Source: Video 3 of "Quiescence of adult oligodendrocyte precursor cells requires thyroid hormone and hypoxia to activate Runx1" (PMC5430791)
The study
The authors purify oligodendrocyte precursor cells (OPCs) from the optic nerves of 7-day-old rats, grow them at low density in serum-free medium, and test how oxygen level and thyroid hormone affect their division, shape and developmental capacity.

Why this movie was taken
It follows living cells after a change of medium. About 300 OPCs were plated on a PDL/fibronectin-coated glass-bottom dish and pre-cultured in 1.5% O2 at 37 °C with the mitogen PDGF (platelet-derived growth factor) and thyroid hormone. On culture day 10 the medium was replaced with PDGF-free medium; this is recording time 0. Single panel, time-lapse differential interference contrast, greyscale, with no fluorescent marker, so cell identity is not labelled in the frames. One image every 15 min for 96 h (385 frames). The printed clock starts at 00:00 and ends at 004:00:00, which fits days:hours:minutes. No scale bar is visible in the frames supplied and no pixel size is stated.

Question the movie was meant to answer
What, if anything, happens to the form and behaviour of these cells in low oxygen after PDGF is removed?

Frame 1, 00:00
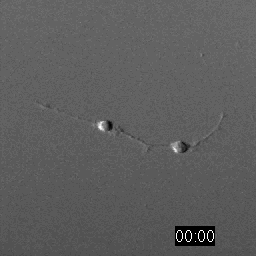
These are two oligodendrocyte precursor cells, judging by the culture and their shape, since no marker confirms identity. In the developing optic nerve, such precursors divide and migrate under PDGF from neighbouring cells, signalling through PDGF receptor alpha. In other work at ordinary oxygen levels, thyroid hormone helps them stop dividing, and PDGF withdrawal usually leads them within days to become multipolar, heavily branched oligodendrocytes, which often die without survival factors. Low oxygen stabilises HIF transcription factors, and its effect is disputed: HIF activation arrested precursor maturation in mice (PMC4290546), whereas 1% O2 raised the share of myelin basic protein-positive cells in rat precursor cultures (PMC2649433). The experiment therefore asks whether cells at 1.5% O2 branch, keep dividing, stay simple or die once the mitogen is gone.

At the moment of withdrawal, both cells still have the precursor form: a small, compact body extends a thin process from each of two opposite poles, with almost no branching. After ten days with PDGF and thyroid hormone, neither has built a visible oligodendrocyte-like arbor. Their facing processes meet or overlap between the bodies, where a short fork suggests an exploring tip. They could be sisters from a recent division, but one frame cannot show this. The bodies' strong relief suggests they are thick and rounded, while the long attached processes argue against mitotic rounding.

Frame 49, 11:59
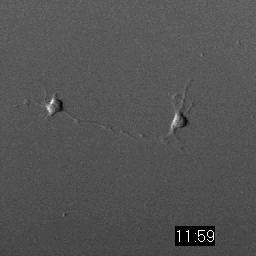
Both cells have left the simple bipolar form and are sending out several short processes, the right-hand cell most clearly, with forked branches from both ends of its body. Early on, the left-hand cell migrated: its body travelled about two diameters along its leading process within two hours, then slowed and nearly stopped by six. Motor-driven movement of the nucleus and body along the process's microtubules probably powered this, while the process behind stayed stretched toward its neighbour, thin and beaded. The right-hand cell stayed in place but withdrew its long curved process and repeatedly replaced it with shorter ones, then shifted about one diameter after ten hours.

This turnover points to actin-rich tips probing the fibronectin, perhaps as PDGF signalling and its drive to migrate fade. It could be the first step of differentiation, but the branches are few and reversible, so exploratory repolarisation fits equally well. Neither cell has visibly divided or died.

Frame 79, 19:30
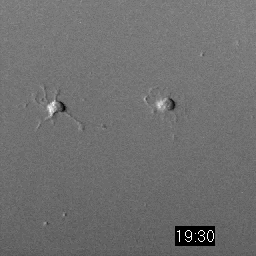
Both cells have now lost their two-ended polarity and are organising processes all around the body, an early step consistent with differentiation. The left-hand cell barely moves. Within about 75 minutes it withdrew the far part of its long process, and the shortening then stalled near a persistent distal remnant, whose link to the cell is hard to see. It now carries roughly five or six short processes, one broad-tipped. With migration halted, it is probably redirecting actin and microtubules from one long axis into several competing branches.

The right-hand cell replaced its sturdy polar branches with a faint surround of thin, curved extensions while its rounded body shifted about one and a half diameters, so it is still motile. The curved outlines could be looping processes or edges of thin membrane sheets; the latter would favour oligodendrocyte differentiation. Weakened adhesion is another explanation, but neither body blebs or fragments, and neither cell has divided.

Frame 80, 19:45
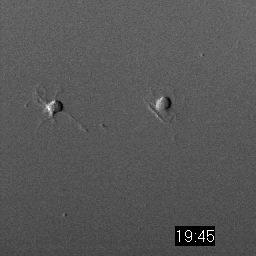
The right-hand cell abruptly reorganised its margin within 15 minutes, so its surround is a dynamic part of the cell, not a settled arbor. The curved extensions on the side facing its neighbour have largely gone, and a straight, taut-looking ridge now runs obliquely beside the body. This could be the edge or fold of a thin membrane sheet, tensioned by actomyosin between adhesion points, or a process pulled straight. The body now looks like a smoother single dome and has shifted by less than half its diameter. Partial rounding before mitosis or loosening adhesion is possible, but nothing here shows division or death, and a focus change may contribute to the smoother look.

The left-hand cell stays anchored while its processes keep remodelling: the longest extends slightly as its broad tip narrows, and those on the far side now form a loop. Such fast turnover still fits exploration as well as early differentiation.

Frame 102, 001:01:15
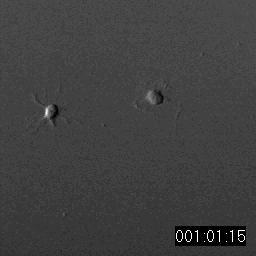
The left-hand cell has gone further toward a multipolar form, replacing its one dominant process with a ring of short ones. That process thickened slightly by about 20:45, sprouted side spurs from about 21:15 and then thinned, yet at midnight it could still be followed out toward its distal remnant; only from about 00:45 is it reduced to short segments. On the far side, a process lengthened and splayed at its tip by 00:30. Six or more slender, sparsely forked processes now radiate around a body that has moved by less than its diameter. The cell is probably dismantling the microtubule bundle of its old axis while actin-rich tips start new branches, consistent with early differentiation but still far from a mature arbor.

The right-hand cell keeps remodelling without settling. Its taut ridge was gone in the next image, 15 minutes later, and a curved one that arched over the opposite side of the body at 00:00 to 00:15 was gone by 00:30. Such short-lived ridges favour ruffling or folding membrane over stable processes. The body has crept under one diameter, with a faint strand persisting behind it. Five hours without division weakens the earlier premitotic-rounding idea, and neither cell shows fragmentation.

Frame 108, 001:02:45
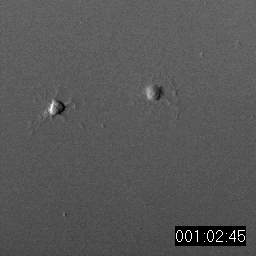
Both cells keep swapping processes faster than they stabilise them, so the left-hand cell's ring of branches is not yet a fixed arbor. By 01:45 it had strengthened a process on its upper side, which forked at the tip by 02:00, then thinned. Its stout lower stub shrank away, and a short, fork-tipped process appeared toward its neighbour by 02:45. The body moved about half its diameter, mostly between 01:45 and 02:15, toward the newer processes, while a longer rear one persisted. Probably their adhesions pulled the body forward, a small residue of migration without a lasting leading process.

The right-hand cell surrounded itself with a nearly complete set of curved extensions by 02:00; by 02:45 the clearest ones lay on the side away from its neighbour. Its body moved less than half a diameter. This again fits a thin, ruffling margin, though looping processes remain possible. Neither cell divided or fragmented, and this turnover alone cannot distinguish early differentiation from continued precursor-like exploration.

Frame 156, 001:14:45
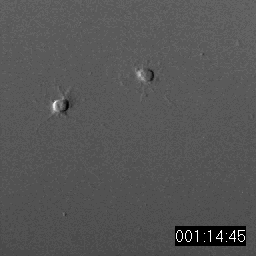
Over these twelve hours neither cell builds a lasting arbor, so the earlier loss of two-ended polarity no longer looks like a one-way step toward differentiation. The left-hand cell stays nearly in place, yet between about 06:45 and 08:45 its body lengthens into a spindle between upper and lower processes. Other processes persist at its sides, so this is a temporary axis within a multipolar cell and not a return to the bipolar form. By 10:45 it is more compact, and it now bears short spikes, a pair of longer processes on its upper side and a faint remnant of its persistent lower process. Probably the cell can still align its microtubules and contractile actin along one axis, but cannot hold that axis.

The right-hand cell moves a little over one diameter net, mostly by 08:45. It swings toward its neighbour by 10:45, then partly back by 12:45, while its lost far-side extensions are replaced by short processes elsewhere. Its shifting adhesions apparently pull without fixed direction. In a companion recording at the same oxygen level, a precursor grown with thyroid hormone, presumably with PDGF still present, swaps its processes just as readily, so turnover alone does not report loss of PDGF. Nearly 39 hours after withdrawal, this fits precursor-like plasticity, although slow differentiation remains possible. No division or fragmentation is visible.

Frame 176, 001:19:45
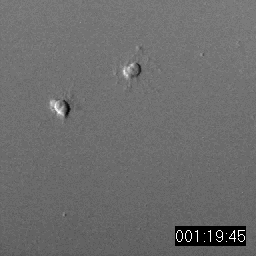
The left-hand cell draws in its arbor and concentrates its surface close to a thicker body, moving further from an oligodendrocyte-like form. Its upper pair of processes shortens unevenly: one is still plain at 16:30 to 16:45, and by about 18:00 only short spikes remain. A low, ruffled lobe builds on the side away from its neighbour from about 18:00. By 19:45 the body is lengthened between that lobe and a tapered lower end, without travelling far. Cortical actomyosin is probably pulling in processes and reshaping the body, perhaps toward another temporary axis. Rounding before mitosis or weakening adhesion could begin similarly, but no cleavage furrow or fragmentation is visible, and one lobe is not convincing death-like blebbing.

The right-hand cell remains motile: it moves about two-thirds of a diameter, slowly until about 17:45, then covering roughly half that distance in the next ninety minutes. A curved extension from its advancing side is lost by 18:00, one nearer its neighbour appears by 19:00, and by 19:45 a knob-tipped process stands on its upper side. Nearly 44 hours after PDGF withdrawal, this continuing search-and-retract behaviour fits precursor-like plasticity better than stable differentiation, although a newly differentiating cell could also still be exploring.

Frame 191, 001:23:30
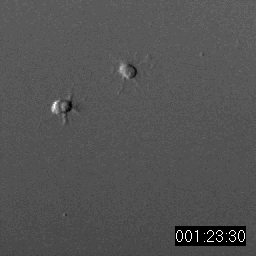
The left-hand cell re-extends processes instead of continuing to round up, so its retraction was reversible and neither mitotic rounding nor detachment followed. Its tapered lower end becomes a stout process by 22:15 and ends in a splayed, foot-like tip by 23:30, when shorter processes also project above and toward its neighbour's side. Its far-side lobe swells to an angular shape by 21:30, then rounds, leaving a cleft beside the smoother dome. Cytokinesis could produce paired lobes, but they do not separate and the cell keeps its processes; more probably, an off-centre nucleus sits beside organelle-rich cytoplasm. The right-hand cell's similar smooth dome and granular cap fit this.

The right-hand cell shifts less than half a diameter, dipping and partly returning. Its curved extensions facing its neighbour lengthen by 21:30, become a short ridge at 22:15 and largely give way to thin, straighter processes by 23:30. Neither arbor has stabilised nearly two days after PDGF withdrawal, which again favours precursor-like plasticity.

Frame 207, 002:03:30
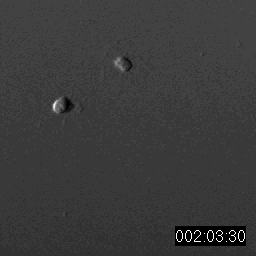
The left-hand cell pulls its surface back into one rounded, domed body, giving up the processes it had just re-extended. Its stout lower process thins by about 00:45, and by 01:30 the foot-like tip looks almost separated from the body; only a faint strand is left by 03:30. Probably the shaft's microtubules and actin are dismantled faster than the tip's fibronectin adhesions release. The body stays in place while its paired lobes shift and then merge, which further weakens cytokinesis as their cause. A tapered edge and a faint, flat patch toward its neighbour suggest it remains attached. Mitotic rounding is possible, but this cell has retracted and recovered before, and neither division nor fragmentation is visible.

The right-hand cell shifts about half a diameter, mostly by 00:45, while extensions appear and fade above it and then on its lower side. By 03:30 few are traceable, partly because the image has dimmed. Two days without PDGF have still produced no lasting arbor.

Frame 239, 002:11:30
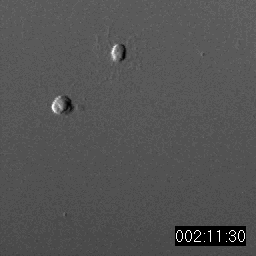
The two cells now diverge: the right-hand cell spreads processes while the left-hand cell stays compact. The right-hand cell sheds a curled extension facing its neighbour by 06:15, then surrounds itself with thin processes, some reaching one to two body diameters above and below it by 10:15 to 11:30. Its body drifts toward its neighbour until about 07:30, then moves away, ending roughly two-thirds of a diameter from its start as a smooth, narrow oval. Probably many small adhesions pull against one another, so no single leading process dominates. This could be early differentiation, but the strands are sparse and still changing.

The left-hand cell stays in place and loses its lower strand by 06:15, while a faint patch beside it persists. A cleft divides its body into lobes at 06:15 to 07:30, then gives way to one granular dome. Eight hours without separation argues strongly against mitotic rounding; sustained cortical contraction or weakened adhesion is likelier, and nothing shows fragmentation.

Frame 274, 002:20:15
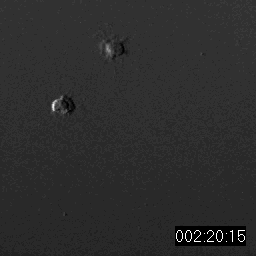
The right-hand cell redistributes its radial processes rather than consolidating them into a stable arbor, and its migration slackens. Fine, wavy strands still surround it at 16:00, but by 17:15 to 18:45 shorter, more distinct ones cluster on its upper and neighbour-facing sides, and by 20:15 they form a ragged fringe close to the body. The body moves less than half a diameter, its slowest stretch so far, but turns from an oval into two lobes by 14:30, and ends with low relief and an uneven outline. Probably it is spreading against many adhesions; slowing while radially branched would suit early differentiation, since immature oligodendrocytes are known to stop migrating (PMC2649433). The lobes have not separated into two cells, so an off-centre nucleus beside organelle-rich cytoplasm remains likelier than cytokinesis.

The left-hand cell stays put without regrowing an arbor. Its cleft returns by 13:00, so the single dome was temporary, and smooth nested lobes persist until 19:45. Within the next 30 minutes its surface roughens and small bumps appear along the edge. Cortical ruffling or early blebbing could explain this; the image dims at 20:15, but the right-hand cell does not roughen in the same way, so dimming alone does not account for it. Neither cell has visibly fragmented.

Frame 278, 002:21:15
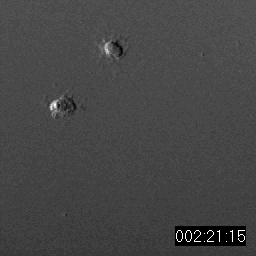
The left-hand cell undergoes an abrupt internal change: between 20:00 and 20:45 its smooth lobes give way to a coarse, pitted texture that is still there at 21:15. Its body sharpens into a wedge with a thin spike above it at 20:30, then broadens, keeping the spike as a thin strand; a smooth bulge stands on its far side from 20:45, with small rounded bumps along its lower edge. The right-hand cell, imaged beside it, does not change in this way, so neither focus nor the dimming that ends by 21:00 explains it. Probably the cortex is blebbing while the cytoplasm condenses or its organelles swell, which would suit the start of cell death; a violent but reversible contraction of the cortex is still possible. The cell stays in place and has not fragmented.

The right-hand cell keeps its fringe and hardly moves. It looks like one low oval at 20:30, then a raised body with a smooth, round lobe from 20:45 to 21:15, again without separating, which argues against cytokinesis. A straight process lies beside the body. The low relief at 20:15 was therefore transient, or partly an imaging effect, and was not sustained spreading toward differentiation.

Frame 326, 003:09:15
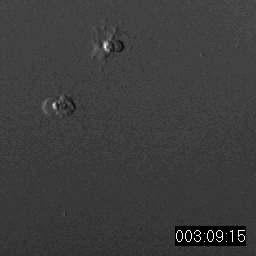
The left-hand cell is probably dying: a smooth, balloon-like bleb has swollen from its far side while the rest of the body has nearly stopped remodelling. The bleb is present by 23:15, enlarges until about 03:15 to nearly the body's width, and then neither retracts nor grows much for six hours. Live blebs usually retract within minutes as the actin cortex rebuilds, so here membrane has probably detached from a failing cortex and filled with fluid as ion control fails. The bumps at 21:15 now look more like early death than ruffling. Late apoptosis and necrosis cannot be separated without a marker.

The right-hand cell remains active, gradually spreading a wider, sparsely branched fringe above and toward its neighbour, clearest from 07:15. Its body stays nearly in place but separates into a small raised mass and a smooth round lobe by 09:15. The lobe may hold the nucleus, though a bleb is possible. The new spread suits early differentiation, but this cell's earlier arbors collapsed.

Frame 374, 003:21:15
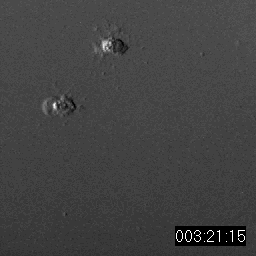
The right-hand cell now also appears to be failing: it stops renewing its processes, and the fringe that looked like possible early differentiation breaks down. Until about 10:30 it is still active, drawing a last arch of thin strands over its smooth lobe. By 11:15 the small mass and the lobe have both enlarged and roughened; afterwards the outline nearly holds its place, but the granular interior keeps shifting between images. The branches shorten into a low, patchy halo, and by 21:15 mostly separate dots lie where continuous strands had been. Probably calcium entry and protease activity are cutting the microtubules and actin, so the processes bead and break, leaving adherent remnants on the fibronectin. This need not be final: in other work, cultured oligodendrocytes regrew severed processes within 16 to 36 hours without dying (PMC3676349). Against recovery, this cell's earlier retractions were followed by new processes within an hour or two, and this one is not in some ten hours.

The left-hand cell stays essentially frozen, its bleb neither retracting nor bursting over twelve more hours, which strengthens the reading that it is dead. Neither cell has visibly divided or formed a lasting oligodendrocyte-like arbor nearly four days after PDGF withdrawal.

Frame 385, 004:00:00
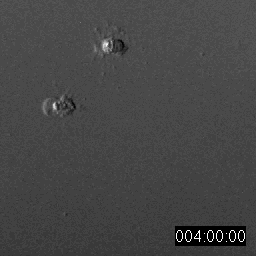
Neither cell recovers in the last three hours. The left-hand cell is almost certainly dead: its bleb neither retracts nor bursts and its interior is as unchanging as the immobile granular bodies in a companion recording, so actin turnover and motor activity have probably stopped while old adhesions hold the remains. The right-hand cell's lobed outline and the dots around it stay where its processes broke down, with no new strand growing. Its granular interior, however, still changes from one image to the next more than twice as much as the left-hand cell's, so shared focus flicker does not fully explain it. Granules jostling in a dead, fluid cytoplasm or residual transport could cause this, so its death is probable but less certain.

Over four days at 1.5% O2 without PDGF, these two cells remodelled for about three days, without visible division or a lasting arbor, then probably died. Loss of PDGF's survival signal is a plausible cause; about half of optic nerve precursors are reported to die within two to three days in culture (PMC8335399). In the companion serum-fed culture at the same oxygen level, some cells stay active through five days of imaging, so low oxygen and observation are not lethal by themselves, although serum supplies survival factors. Two unlabelled cells cannot separate these causes.

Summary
Oligodendrocyte precursors depend on PDGF for division, migration and survival, and the cytoskeleton builds their processes while adhesion to fibronectin anchors them. At 00:00 both cells, presumed precursors, were compact and bipolar. The left-hand cell migrated along its leading process, fastest in the first two hours, then nearly stopped by six. Both lost their two long axes by 19:30, and the left-hand cell was multipolar at 001:01:15. Over the next two days both repeatedly grew and withdrew short processes, probably because adhesions and microtubules did not stabilise. The left-hand cell withdrew most processes by 002:03:30, while the right-hand cell kept creeping, spread sparse fringes and slowed almost to a halt by about 003:00:00. Between 002:20:00 and 002:20:45 the left-hand cell's smooth lobes turned coarse and pitted; a persistent bleb then swelled and the cell froze, which suggests death. The right-hand cell's processes broke into dots between about 003:10:30 and 003:21:15, so it probably died too, although its interior still shifted slightly. Neither cell divided, and neither had recovered by 004:00:00.

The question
The movie answers this partly. After PDGF removal at 1.5% O2, these two cells changed from bipolar (00:00) to multipolar (001:01:15), went on remodelling through the second and third days (001:23:30, 002:20:15), and then probably died (004:00:00). They neither stayed as simple precursors nor built a lasting oligodendrocyte arbor. The authors' legend presents the recording as precursors differentiating into oligodendrocytes; lost bipolarity, fading migration and absence of division fit early or abortive differentiation. Process turnover is weaker evidence: a companion precursor with thyroid hormone at the same oxygen level, presumably with PDGF, also turns multipolar and swaps processes within 24 hours. Form alone cannot decide. Nor can the movie show that PDGF withdrawal or low oxygen caused any of this, because it has two cells, no markers, and no matched PDGF-maintained or normal-oxygen control. In the companion serum-fed culture, some cells stay active for five days at this oxygen level, so low oxygen is not lethal by itself.

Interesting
The right-hand cell moved roughly eight body diameters net, mostly without a lasting leading process, while fixed debris kept its place. Its pace fell from about one diameter every six hours on the first day to under a quarter by the fourth. It may migrate by shifting short adhesions and then settle as it differentiates or weakens. I am confident of the movement and slowing, not the mechanism. Paxillin and actin reporters, with myosin inhibition, would test it.

The left-hand body occupied clearly more area by late on the third day than at the start; the right-hand body's change was small and uncertain. This could be differentiation-related growth, flattening or swelling before death. Three-dimensional volume imaging with O4 and MBP staining would separate these explanations.

The cells seem to die differently and about half a day apart: one changes within 45 minutes and forms a persistent bleb, the other loses its processes into dots over hours. Different death pathways, or different reserves of survival signalling, are possible; with two cells I am unsure. Caspase-3 and membrane-integrity dyes, IGF-1 or PDGF rescue, and an unilluminated control would test this.

